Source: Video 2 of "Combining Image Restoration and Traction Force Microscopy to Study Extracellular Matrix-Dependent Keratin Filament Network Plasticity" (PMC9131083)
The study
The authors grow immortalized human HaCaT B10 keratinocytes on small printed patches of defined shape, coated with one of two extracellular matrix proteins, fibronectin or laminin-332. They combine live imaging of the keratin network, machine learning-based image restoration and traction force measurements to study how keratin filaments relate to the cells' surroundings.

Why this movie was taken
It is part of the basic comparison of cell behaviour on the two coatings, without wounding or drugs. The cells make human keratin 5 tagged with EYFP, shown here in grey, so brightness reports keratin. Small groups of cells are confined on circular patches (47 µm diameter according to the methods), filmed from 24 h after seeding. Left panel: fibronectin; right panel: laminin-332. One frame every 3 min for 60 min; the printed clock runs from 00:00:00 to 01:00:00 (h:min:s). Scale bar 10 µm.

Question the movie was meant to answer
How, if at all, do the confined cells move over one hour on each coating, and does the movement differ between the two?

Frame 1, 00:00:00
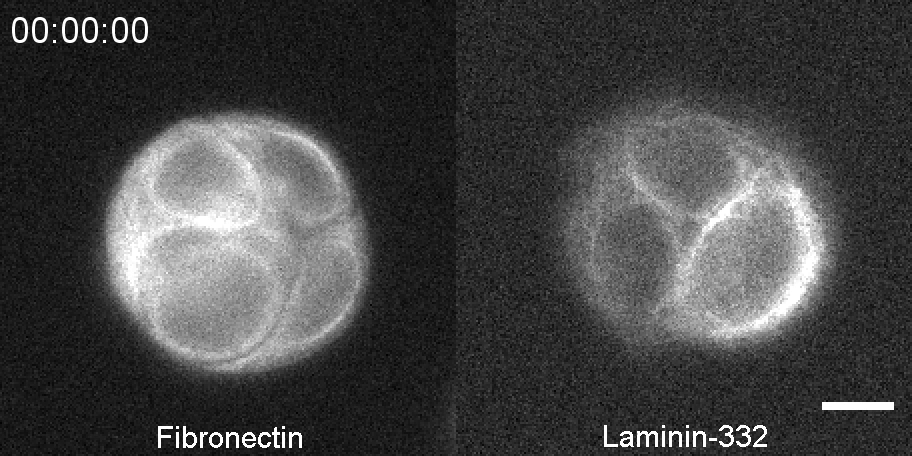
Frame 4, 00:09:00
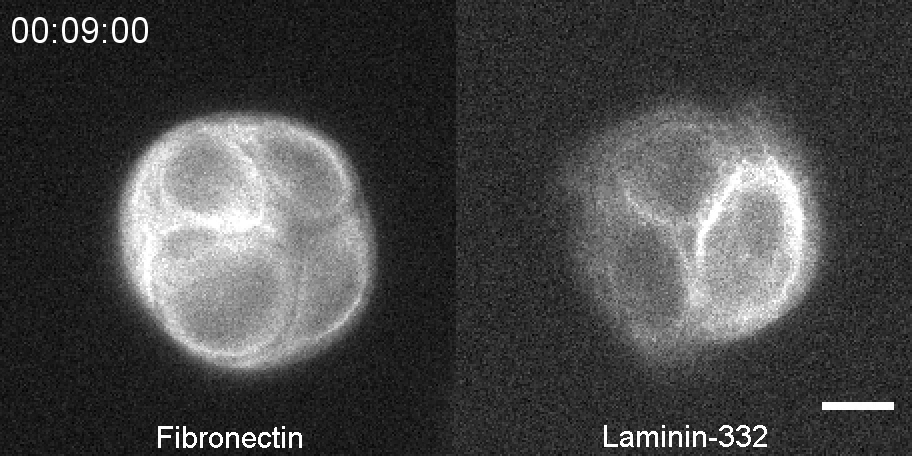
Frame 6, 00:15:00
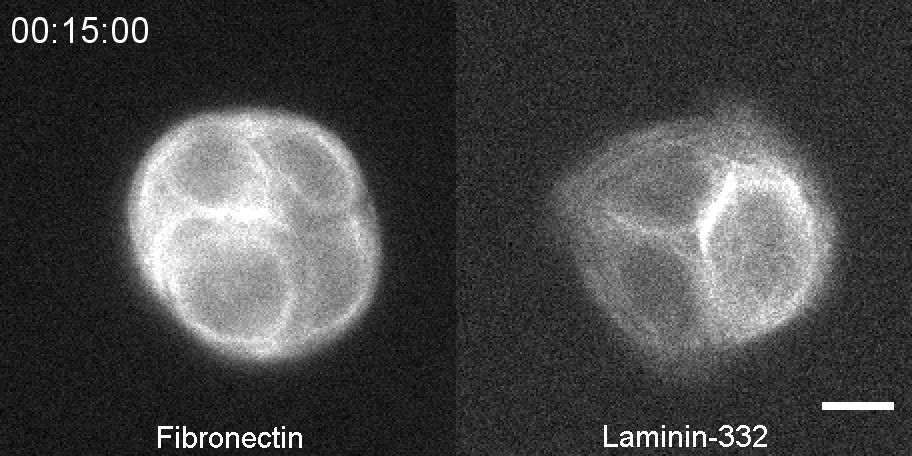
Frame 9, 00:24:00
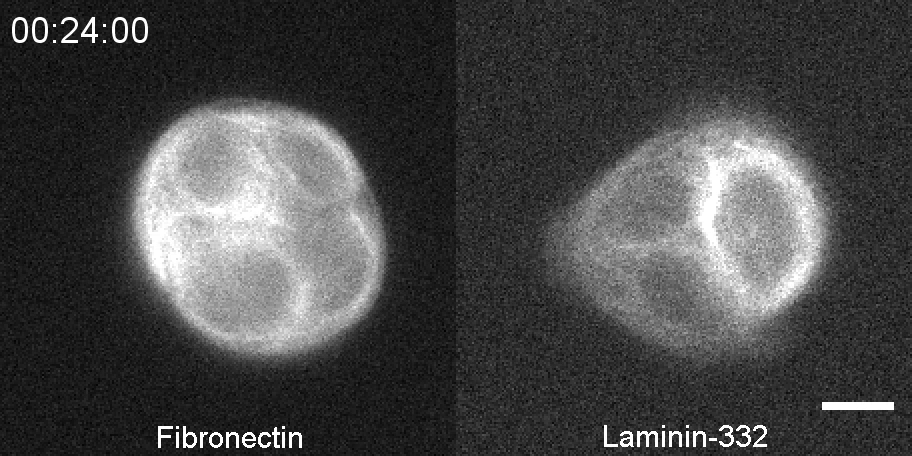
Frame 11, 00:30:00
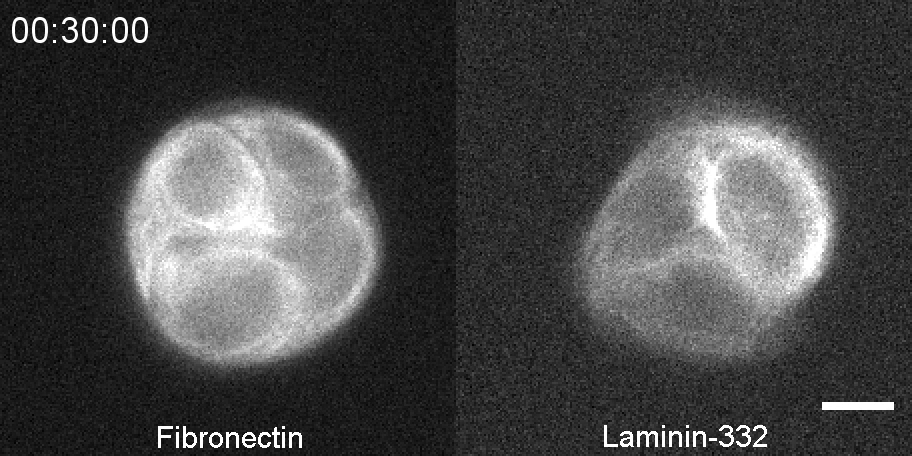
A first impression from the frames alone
The bright keratin streak stays on the landmark cell's front contact and does not form on its rear contact. Seen: the streak lies along the landmark cell's contact with the same neighbour throughout, while that neighbour moves from the top to the left. The landmark's other contact, with the cell behind it, stays more diffuse and never forms a comparable rod. The group turns counterclockwise, so the streak marks the landmark's front contact. Earlier notes describe persistence and possible tension but not this front-rear asymmetry. Inference: a moving cell in a rotating group may store or bundle keratin where it meets the rear of the cell ahead, through junction loading, compression or asymmetric desmosome anchorage. Established elsewhere: pulling on cadherin contacts can reorganize keratin toward the stressed contact, so polarity is plausible. The streak may instead be pre-existing and simply inherited, because it is already bright in the first frame.

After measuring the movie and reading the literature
Keratin stays brighter on one neighbour contact
In a trio of skin cells turning together on laminin, the brightest cell keeps a dense keratin band against the cell ahead of it and not against the cell behind, but one cell cannot show that the turning causes this.

The decisive tests, a reversal of rotation and blind scoring of many groups, could not be run. What follows is one cell in one group.

Three keratinocytes on a laminin-332 patch turn counterclockwise by about 100° in an hour (101° by image correlation; 92-105° by nuclei). One is much richer in tagged keratin and keeps the same cell ahead and the same cell behind.

Its front contact carries more keratin than its rear contact in 21 of 21 frames, by a factor of 1.16-1.40; a ring scan around the nucleus agrees in 21 of 21. The front contact is clipped in the video and the rear almost never is, so the true difference is probably larger. Straightened, the front is a continuous rod and the rear a diffuse band. Neither contact length nor neighbour brightness accounts for it.

Several measurements temper this. In frames 1-4 the cell's free edge is its brightest part, and it then fades unevenly. The rear band is broader in 9 of 11 sampled frames, not in frames 7 and 9. The cell ahead shows the opposite order, dimmer in front than behind; a ring of three contacts forces such a mix. The ratio ends where it began (1.26 and 1.27).

The flat ratio favours an ordinary reading: a stable junctional bundle present before filming and carried round with its cell, as known in this HaCaT line (PMC7010626). This is inference; no junction or membrane was labelled. The band does widen and then narrow, so it is not inert.

A motion-linked reading is not excluded. The paper's Fig. 1E shows a laminin group turning clockwise whose brightest patch also lies on the bright cell's front contact. The fibronectin group, turning about 29° counterclockwise, leans weakly the same way (front/rear 219/205 to 215/189), though its patch gathers late at the inner corner. Three of three would share a side by chance about one time in four, and one was judged by eye. Video 1 has no contacts.

Each contact is one cell's front and another's rear. Published work in Xenopus places keratin at rear contacts under tension (PMC5603733; PMC11360141); here that would assign the streak to the cell ahead. Early it merges with the bright cell's shell; later it forks from its nuclear ring. Ownership stays open.

The source text and figures examined measure rotation and keratin flow, not contact keratin. The next step is to score front and rear contacts in its 38 series per coating, split by turning sense.

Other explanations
1) Motion-linked polarity, by load or compression at the front contact (about 20%). The tests it needs could not be run: a reversal, several groups scored blind, and force or junction labels. For: the trio and the Fig. 1E group turn in opposite senses, yet the bright cell's brightest contact is at its front in both; fibronectin leans weakly the same way. Against: 3 of 3 groups agree, but three would share a side by chance about 1 time in 4 even with only two contacts per cell; Fig. 1E is one still judged by eye; the fibronectin difference is 7-14%, partly clipped, and its patch gathers late at the cell's inner corner, next to the rear flank; faster rotation or time does not raise the ratio.
2) The streak belongs partly or wholly to T's rear (about 10%), as the Xenopus model of rear contacts would predict. For: the peak shifts towards T late (+6 px in frame 7, -5 px in frame 21), within hand-placement error; the streak forks from L's nuclear ring at its outer end. Against: early it merges with L's bright shell.
3) Optical or geometric: contact tilt, focus or height (about 10%). For: the free edge and other contours change brightness; no z data; clipped video. Against: the difference lasts an hour through about 100° of turning.
Poor fits: neighbour expression (T and W nuclear levels 55-71 and 51-59, a check, against a 24-56 level contact gap); contact length (8.9-11.5 versus 8.3-10.6 µm).

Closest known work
Nearest opened: PMC7010626 (passages): desmosome-anchored keratin filaments in HaCaT colonies merge into stable bundles. Same line and reporter, same kind of structure. Left as new: only that in one turning group the dense band stays on one side of one cell for an hour; no cause.
PMC9131083 (source, opened): same movie; reports rotation, not contact polarity.
PMC5603733 (opened, passages; review): tension on Xenopus mesendoderm cells reorganizes keratin at cadherin contacts through plakoglobin (Weber 2012), with filaments proposed to suppress protrusion at the posterior. Same theme, but rear contact and another tissue.
PMC11360141 (opened, passages): restates that result for rear contacts of leading cells. The originals PMC3264825 and PMC5769636, and PMC6122997 on intermediate filaments and cell-cell contacts in collective migration, were not in the open collection and are unread.
PMC13558057 (opened, passages): stretched epithelia form thick keratin bundles that bisect junctions; imposed stretch, no rotation.
PMC7067805 (opened, passages): front-biased keratin flow in single keratinocytes; no contacts.
PMC9943890 (abstract opening only): rotation of T84 colonies; keratin not mentioned there.

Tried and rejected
Automatic nucleus tracking drifted off the nuclei, so nuclei and contacts were placed by hand and tested by jitter. Overall bleaching: rejected by steady panel means. Neighbour brightness and contact length do not explain the gap. Clipping cannot create the excess. That Fig. 1E is the same group mirrored was rejected by eye (four outlines against three), not by registration. Ownership of the streak from peak offset: inconclusive. Per-cell front-rear counting within the trio: uninformative (2 of 3, forced by a three-contact ring). The printed scale bar gives groups smaller than expected for a 47 µm patch, so µm values are approximate.

